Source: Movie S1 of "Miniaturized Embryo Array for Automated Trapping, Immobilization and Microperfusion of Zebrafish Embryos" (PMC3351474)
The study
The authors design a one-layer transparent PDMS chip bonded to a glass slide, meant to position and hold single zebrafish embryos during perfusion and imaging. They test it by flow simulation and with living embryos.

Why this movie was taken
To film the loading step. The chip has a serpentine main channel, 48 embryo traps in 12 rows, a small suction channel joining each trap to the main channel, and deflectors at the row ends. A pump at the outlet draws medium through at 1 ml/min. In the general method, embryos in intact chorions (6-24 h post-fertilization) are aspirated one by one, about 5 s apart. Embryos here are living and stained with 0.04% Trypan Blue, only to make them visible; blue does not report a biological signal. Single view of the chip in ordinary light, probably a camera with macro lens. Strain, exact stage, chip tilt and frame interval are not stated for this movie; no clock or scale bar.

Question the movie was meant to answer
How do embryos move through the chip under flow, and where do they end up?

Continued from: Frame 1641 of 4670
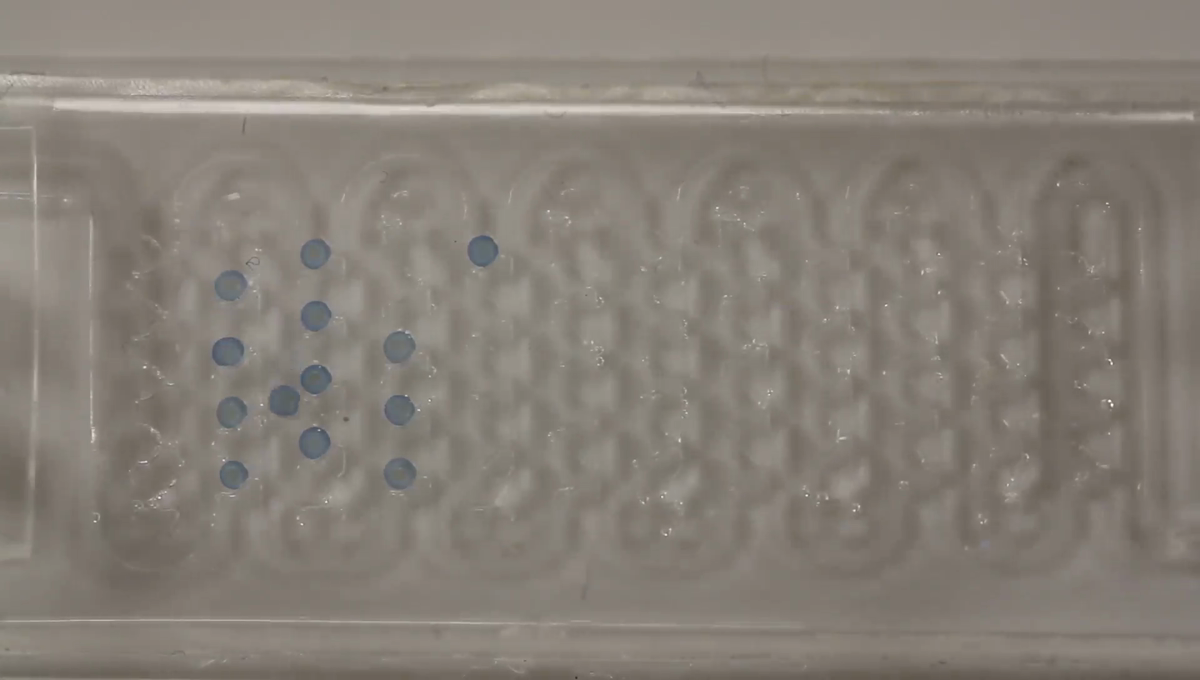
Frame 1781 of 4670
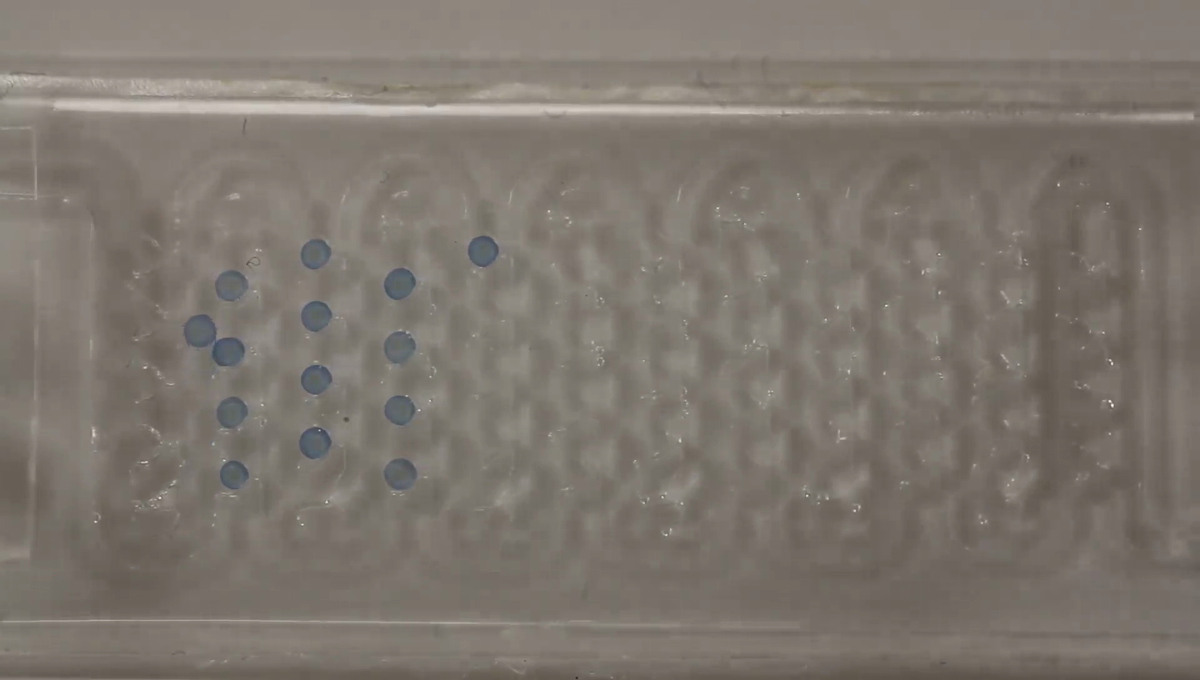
The first three loading rows are now full, because the thirteenth embryo seats in the third row's last open trap. It passes the second row's newly plugged last trap without the slowing that earlier embryos showed while that trap was open, so the slowing there probably was a sign of suction. It then rounds the bend, passes three held chorions, draws level with the open trap, moves sideways into it and stays. The eleventh missed this trap with the same neighbours already seated, so chance again decides a capture before a bend. Thirteen embryos are held, with chorions visibly round and undisturbed.

Supply resumes with a fourteenth embryo. It starts down the entry row at well over one trap spacing per eight frames, but slows by about half as it passes the four open traps. Beside the first loading row it averages under half a spacing and now touches the third chorion there. The thirteenth passed the full part of the third row faster than the fourteenth crossed the entry row, so seated neighbours alone do not cause the crawl. If the entry row's suction channels rejoin the next row, medium from those unplugged outlets may press passing embryos against the held ones; this remains a guess.

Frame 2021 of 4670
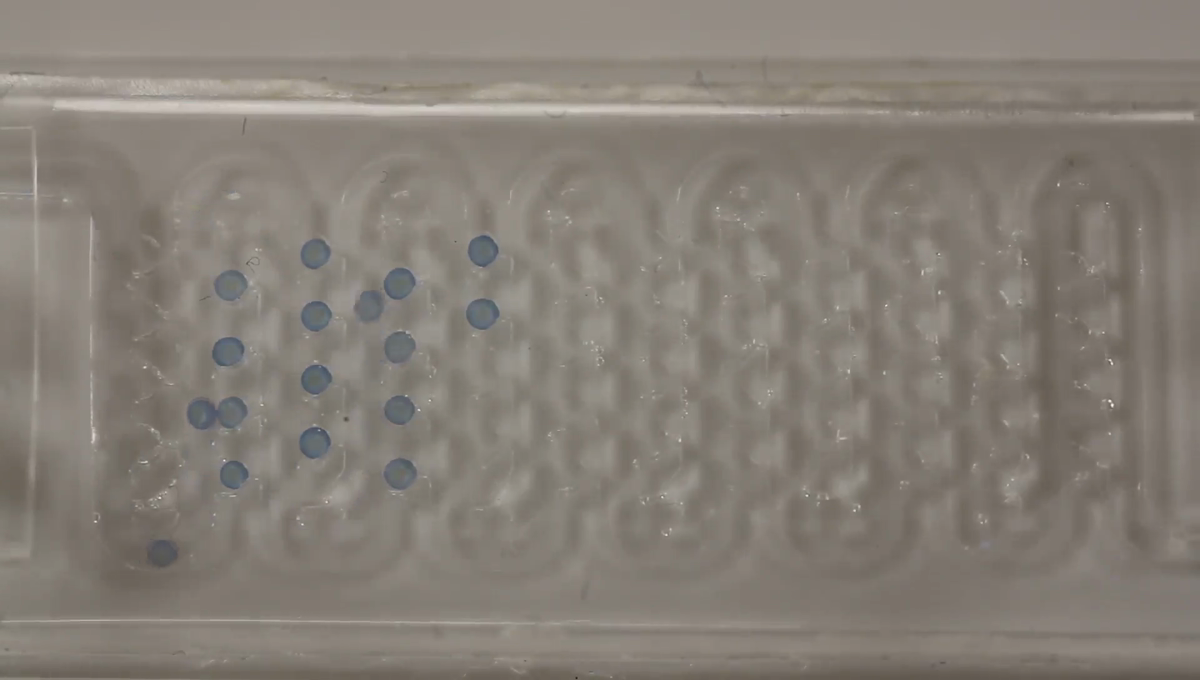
The array extends sequentially into the fourth loading row: the fourteenth embryo sweeps past the full second and third rows, rounds the bend and settles in the second trap, beside the eleventh. Fourteen are now held, with no visible displacement or loss of chorion roundness.

Supply picks up. The fifteenth is already travelling the full third row, the sixteenth touches the second held chorion of the first loading row, and the seventeenth is in the near bend. All three passed the entry row uncaptured.

The crawl belongs to the place, not the embryo: the fifteenth covers about two trap spacings per 40 frames in the first loading row, then several times that in the second. A better guess than my pressing idea is a shunt. The entry row's open suction channels may leak medium straight into the next row, starving the bend, whereas plugged traps keep flow in the main channel. Speeding up along the crawl row would fit this, though wall contact may add drag.

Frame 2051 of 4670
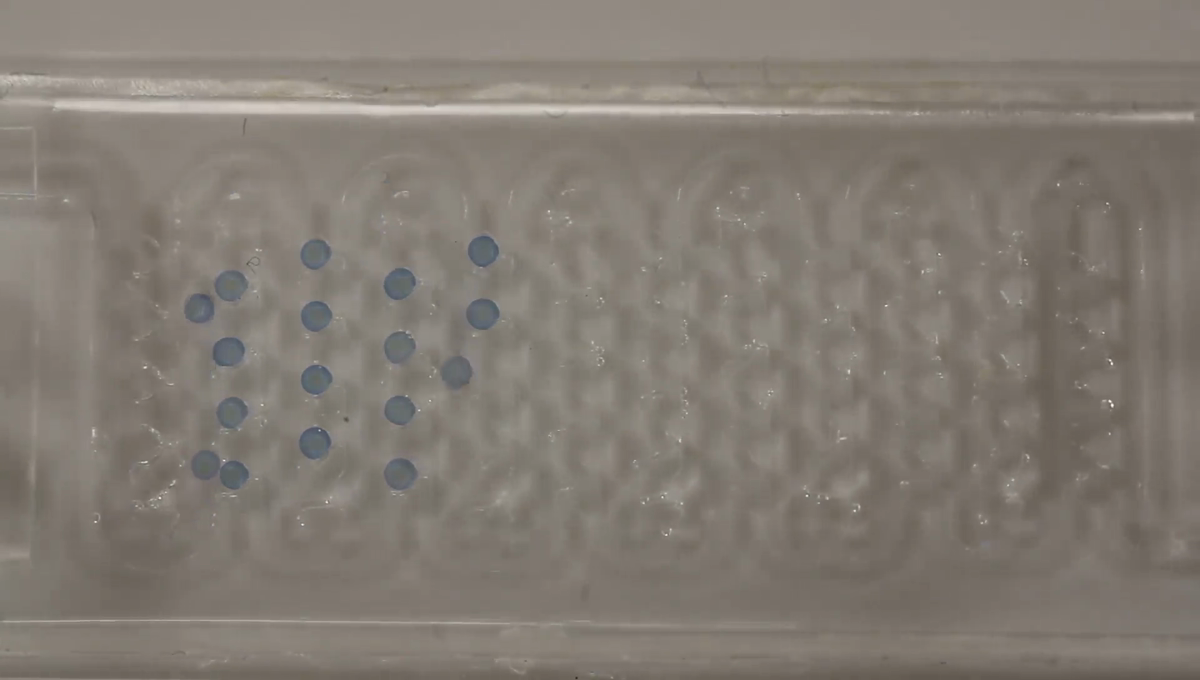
The flow keeps moving embryos past occupied traps, and the fifteenth has now reached an open one. It leaves the full third row, rounds the bend, sweeps past the two held chorions of the fourth row and draws level with the third trap. It is still in the channel, with no sideways step, so capture is not established. All three free embryos hold still over the last five frames, probably a repeated image or a brief flow pause rather than arrest by suction.

Before that, the fifteenth travelled about four times as fast as the sixteenth, which edged past the third held chorion of the first loading row. Under the same pump at the same time, this confirms that speed depends on place. The seventeenth moved through the near bend faster than it now creeps against the first held chorion, so my idea of a starved bend cannot be the whole explanation; contact drag probably adds to it.

Fourteen embryos remain held, visibly round, and none follows in the entry row.

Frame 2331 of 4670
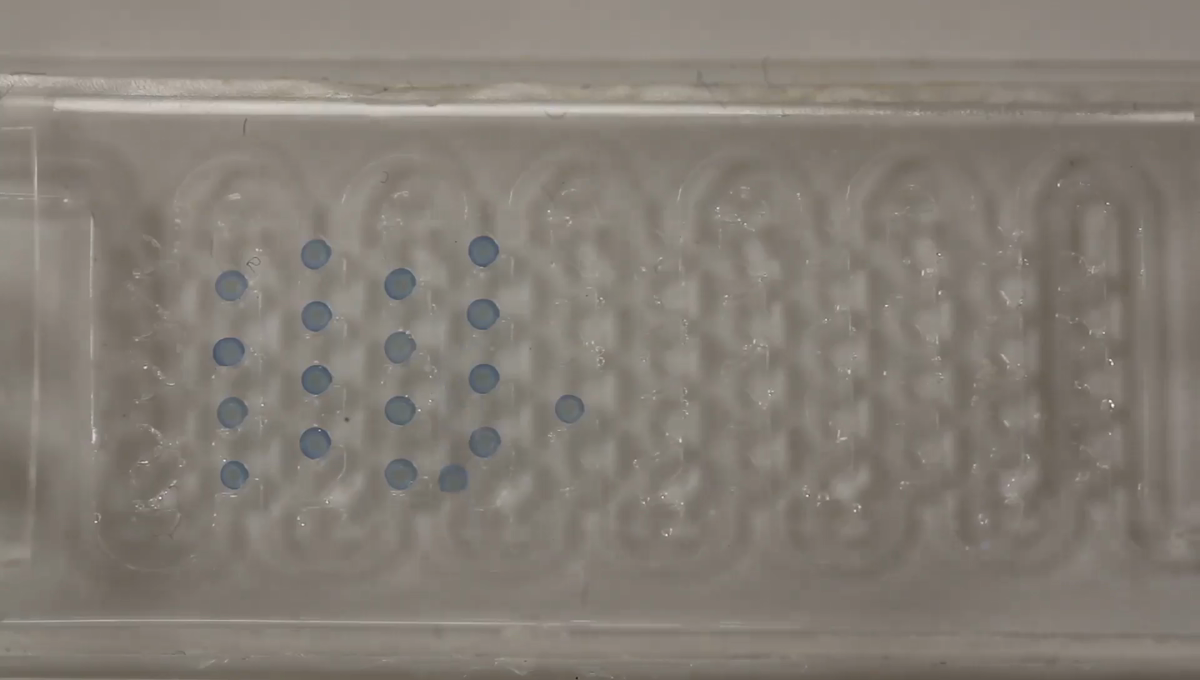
Capture continues to fill the array downstream, and the fourth loading row is now complete. The fifteenth embryo misses the open third trap and settles in the last one before the bend. The sixteenth then sweeps through the full rows and fills the gap. My view that the trap before a bend pulls weakly needs softening, since this one captured the first embryo to reach it, while the third trap was missed.

The seventeenth skips the fifth row's first trap and comes to rest in line with the second, so it is very probably captured, making seventeen held. The eighteenth, uncaptured in the entry row, now leaves the full fourth row. It crawled past the first loading row, then moved about three times faster through the later rows, touching held neighbours without being caught. That fits plugged traps keeping medium in the main channel, though friction could still contribute to the crawl.

Nothing follows in the entry row. Held chorions stay seated and visibly round.

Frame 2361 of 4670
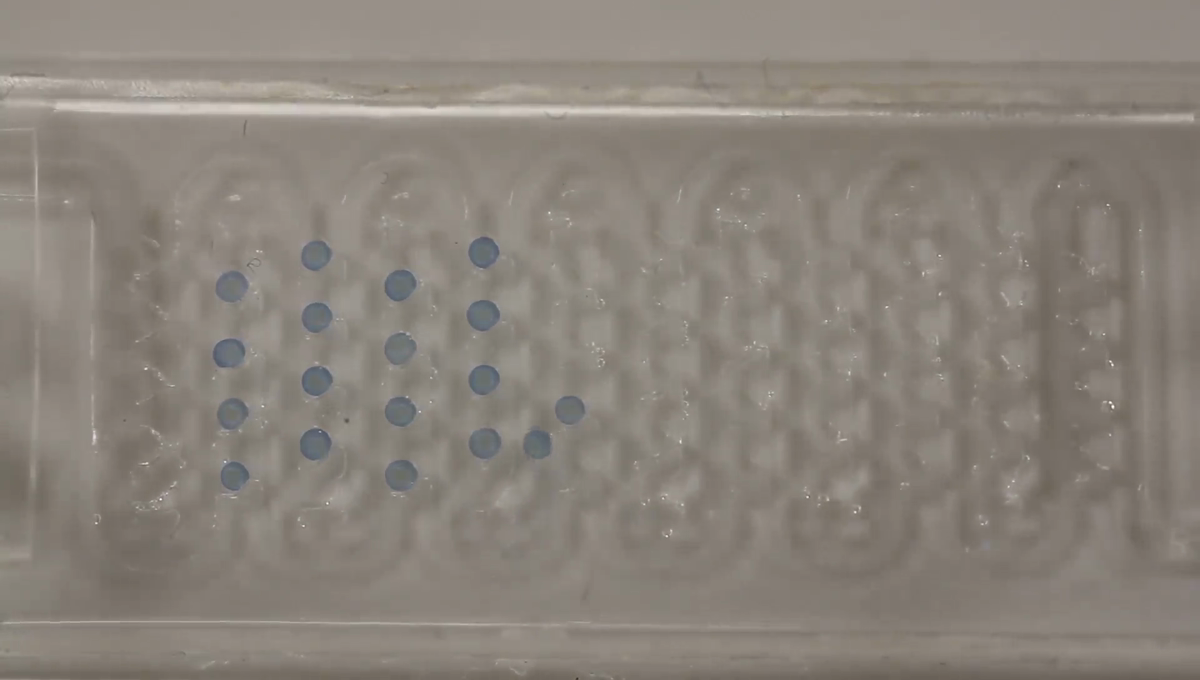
An open trap again fails to capture. The eighteenth embryo sweeps quickly around the bend into the fifth row, draws level with the vacant first trap, edges toward it, then swings back out and moves on. That sideways shift suggests brief suction, though swinging wide out of the bend could produce it too. The seventeenth had also skipped this trap, but has stayed put beside the second, so seventeen are now held.

The eighteenth slows steadily, from more than one trap spacing in five frames to about a third of one in the last ten, and is now between the first trap and the seated seventeenth. It touches no neighbour, so contact between chorions cannot explain this slowing. It better fits the shunt idea: three open suction channels in this row probably divert medium from the main stream, whereas plugged rows keep it there. Drag along the channel floor or wall remains possible.

The sixteen chorions in the four full rows do not move, and the entry row is still empty.

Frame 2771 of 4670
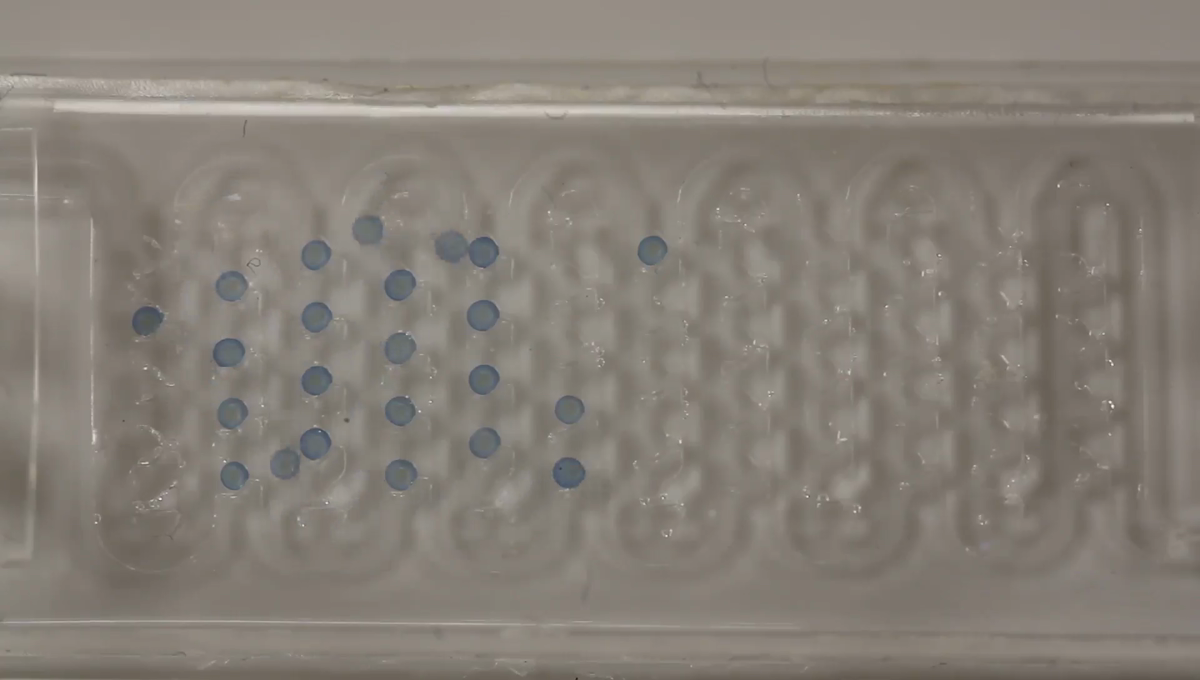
The array gains captures at both ends, and the entry row holds an embryo for the first time. A newcomer following close behind two others stops in that row's second trap and stays while a later embryo passes. I was wrong to suspect that row of being unable to capture: its traps work but catch rarely, perhaps because embryos usually pass too far from the inlets or the pull is weak.

Downstream, the eighteenth pauses and leans toward each of the fifth row's last two open traps, escapes both and holds in the sixth row's first. It needs over 50 frames for that partly open row, against about 20 for a full one, so open outlets probably do draw medium from the main stream. The nineteenth seats in the fifth row's first trap, skipped by the two before it. Twenty now appear held.

The two embryos ahead of the entry-row capture wedge together against the first seated chorion of the first loading row and halt for about 25 frames. Another embryo keeps its normal speed meanwhile, so this is local jamming, not a pump pause; they free themselves without dislodging it. Behind them, one unobstructed embryo crosses that row in about 50 frames, against 54-81 before: a first hint that plugging one entry trap returns flow. All three now travel the full rows. Seated chorions remain visibly round.

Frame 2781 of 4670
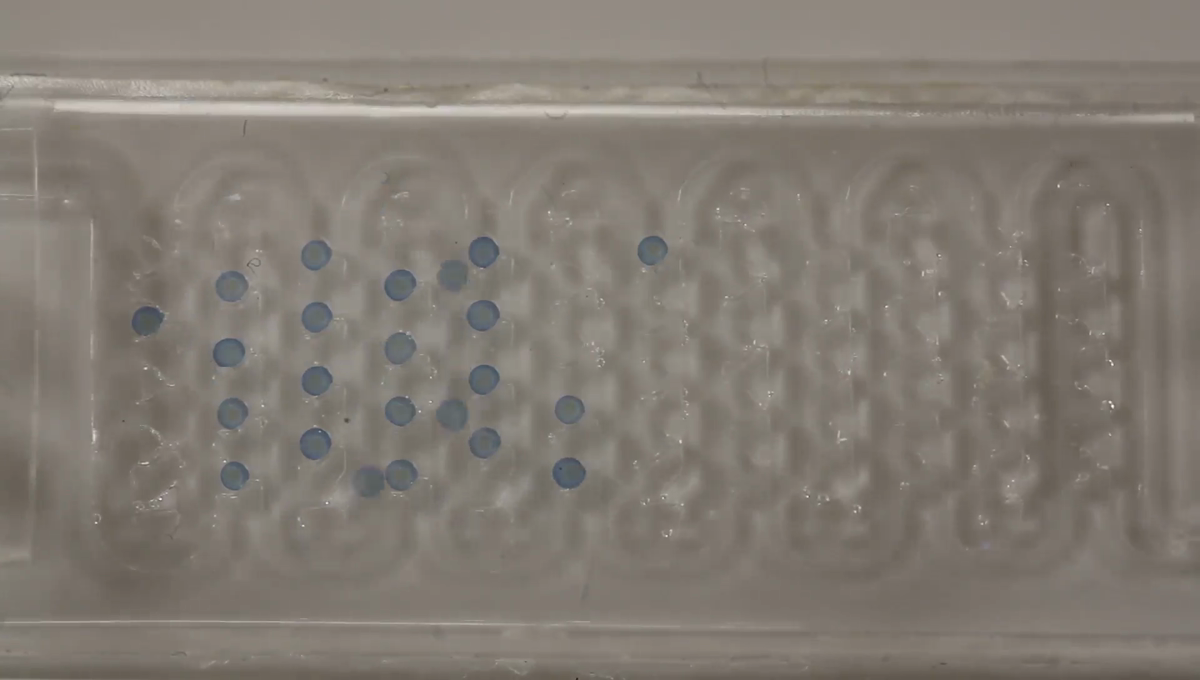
The filled rows act as a transit route, handing three free embryos toward the remaining vacancies without capturing any of them. The leading embryo passes the second and third held chorions of the fourth row. The middle one leaves the full third row, rounds the bend and moves past the fourth row's first occupant. The trailing one leaves the second row and draws close beside the third row's first chorion. None of the twenty held embryos shifts, and their chorions stay round. The next open traps on this route are the fifth row's last two.

All three keep up a brisk pace, more than one trap spacing per eight frames, in different channels and beside different neighbours. Full rows therefore seem to carry similar main flow, and a momentary shared change of step is more likely uneven frame timing than suction. The eighteenth's slowing, by contrast, lasted for a whole partly open row and beyond, so it still supports the shunt idea. No newcomer follows in the entry or first loading row.

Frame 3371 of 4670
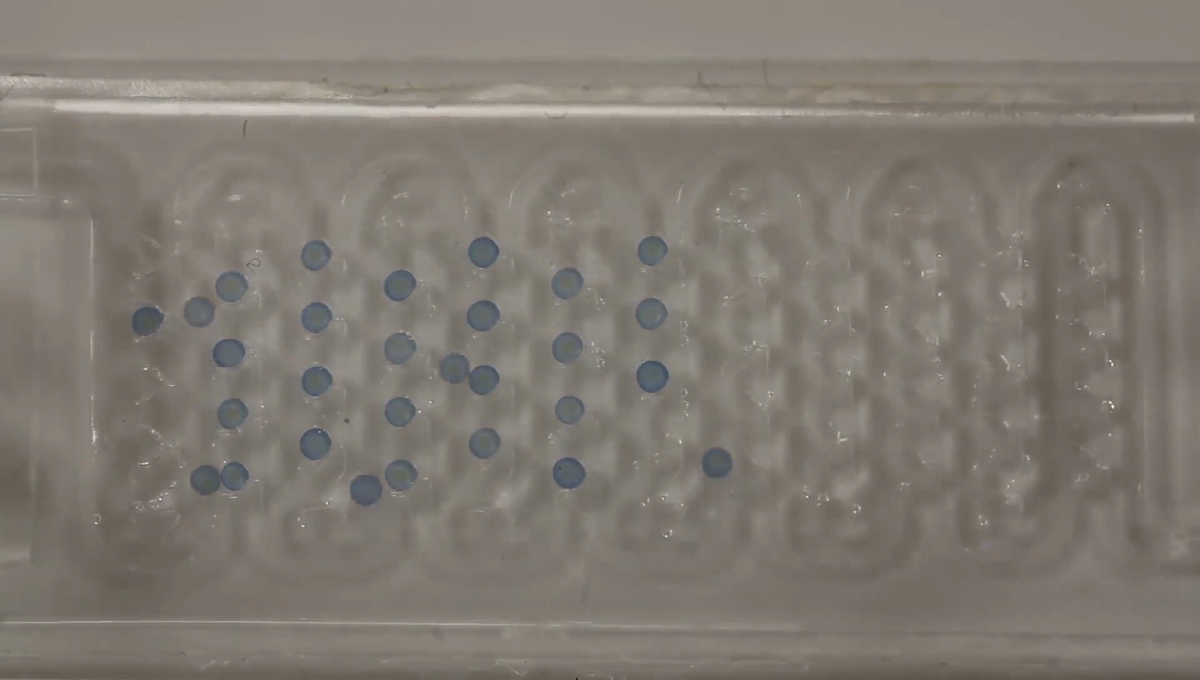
Capture has filled the fifth loading row and extended into the sixth, so 24 embryos now appear held. Of the three that were in transit, one seats in the fifth row's last trap and another follows into the third, while the remaining one settles beside the sixth row's first occupant. The twenty-fourth embryo then runs past all five full rows and takes the next vacancy, the sixth row's third trap.

Supply has resumed, with five embryos free. The leading one has missed the sixth row's open last trap and is already in the seventh row beside its first position, too early to call held. Newcomers still pass the entry row's open traps, some brushing its lone occupant without either being dislodged.

They now pass the first loading row in 42-51 frames, against a median of 66 before that occupant seated, while the full second to fourth rows still take about 20. A change confined to the stretch around the plugged trap cannot come from the pump. The fifth row agrees: it took the eighteenth over 50 frames while three traps were open, and takes about 21 now that it is full, despite more neighbours to rub against. Leakage through unplugged traps is therefore the best explanation of the crawl, with contact drag a smaller addition. In simulated single-cell traps, a seated cell likewise cuts flow through its trap and speeds the main channel (PMC4661846). Held chorions remain visibly round; survival cannot be judged here.

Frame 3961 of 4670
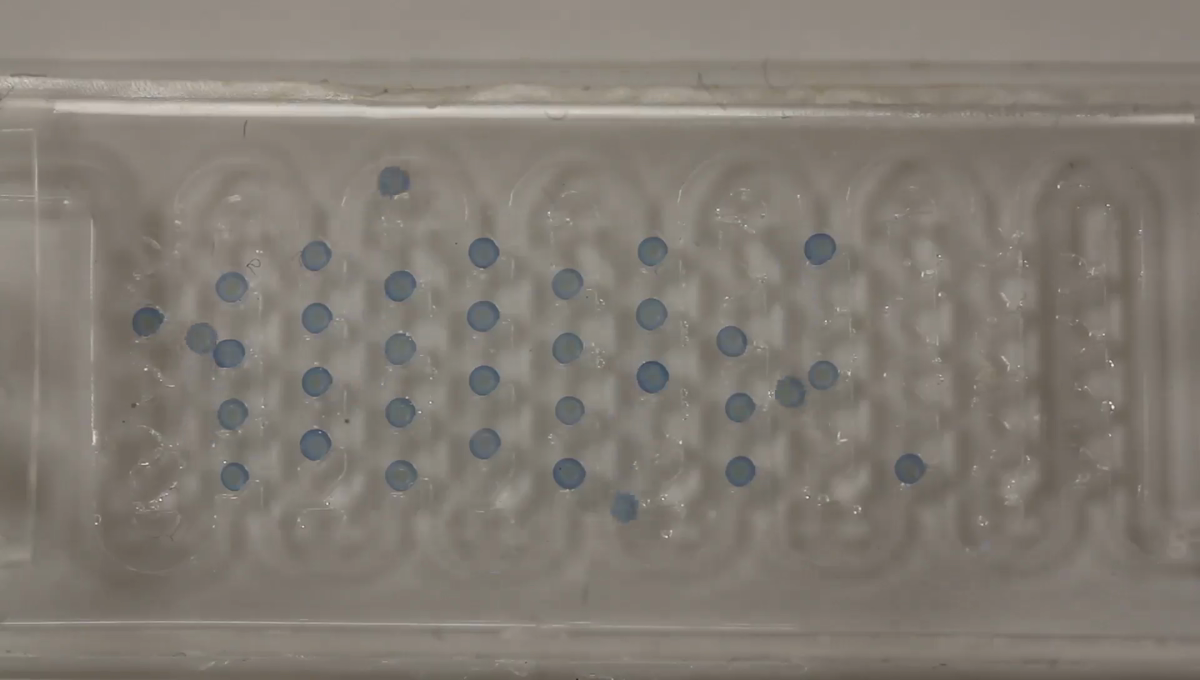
Loading has moved into the seventh to ninth rows, but it now leaves more gaps. Embryos settle in the seventh row's first and second traps, confirming the leading one's hold. The next skips that row's open third trap and takes the eighth row's first; its follower fills the skipped trap. Another passes several vacancies to seat in the ninth row's first trap, needing about 40 frames for the eighth row while three of its traps were open, twice the full-row time. The newest capture is in the eighth row's third trap, where the embryo stays seated as a later one brushes past. That makes about 30 held.

At least eight embryos have now missed the sixth row's last trap, more than ordinary chance suggests. Its suction is probably weak, perhaps from a blocked or poorly formed outlet, though none is visible. The entry row's open traps also miss every newcomer.

Newcomers still pass the first loading row in about 45 frames, more slowly than the roughly 20 of the full rows, as expected if three entry traps go on leaking medium. Four remain free; seated chorions stay put and round.

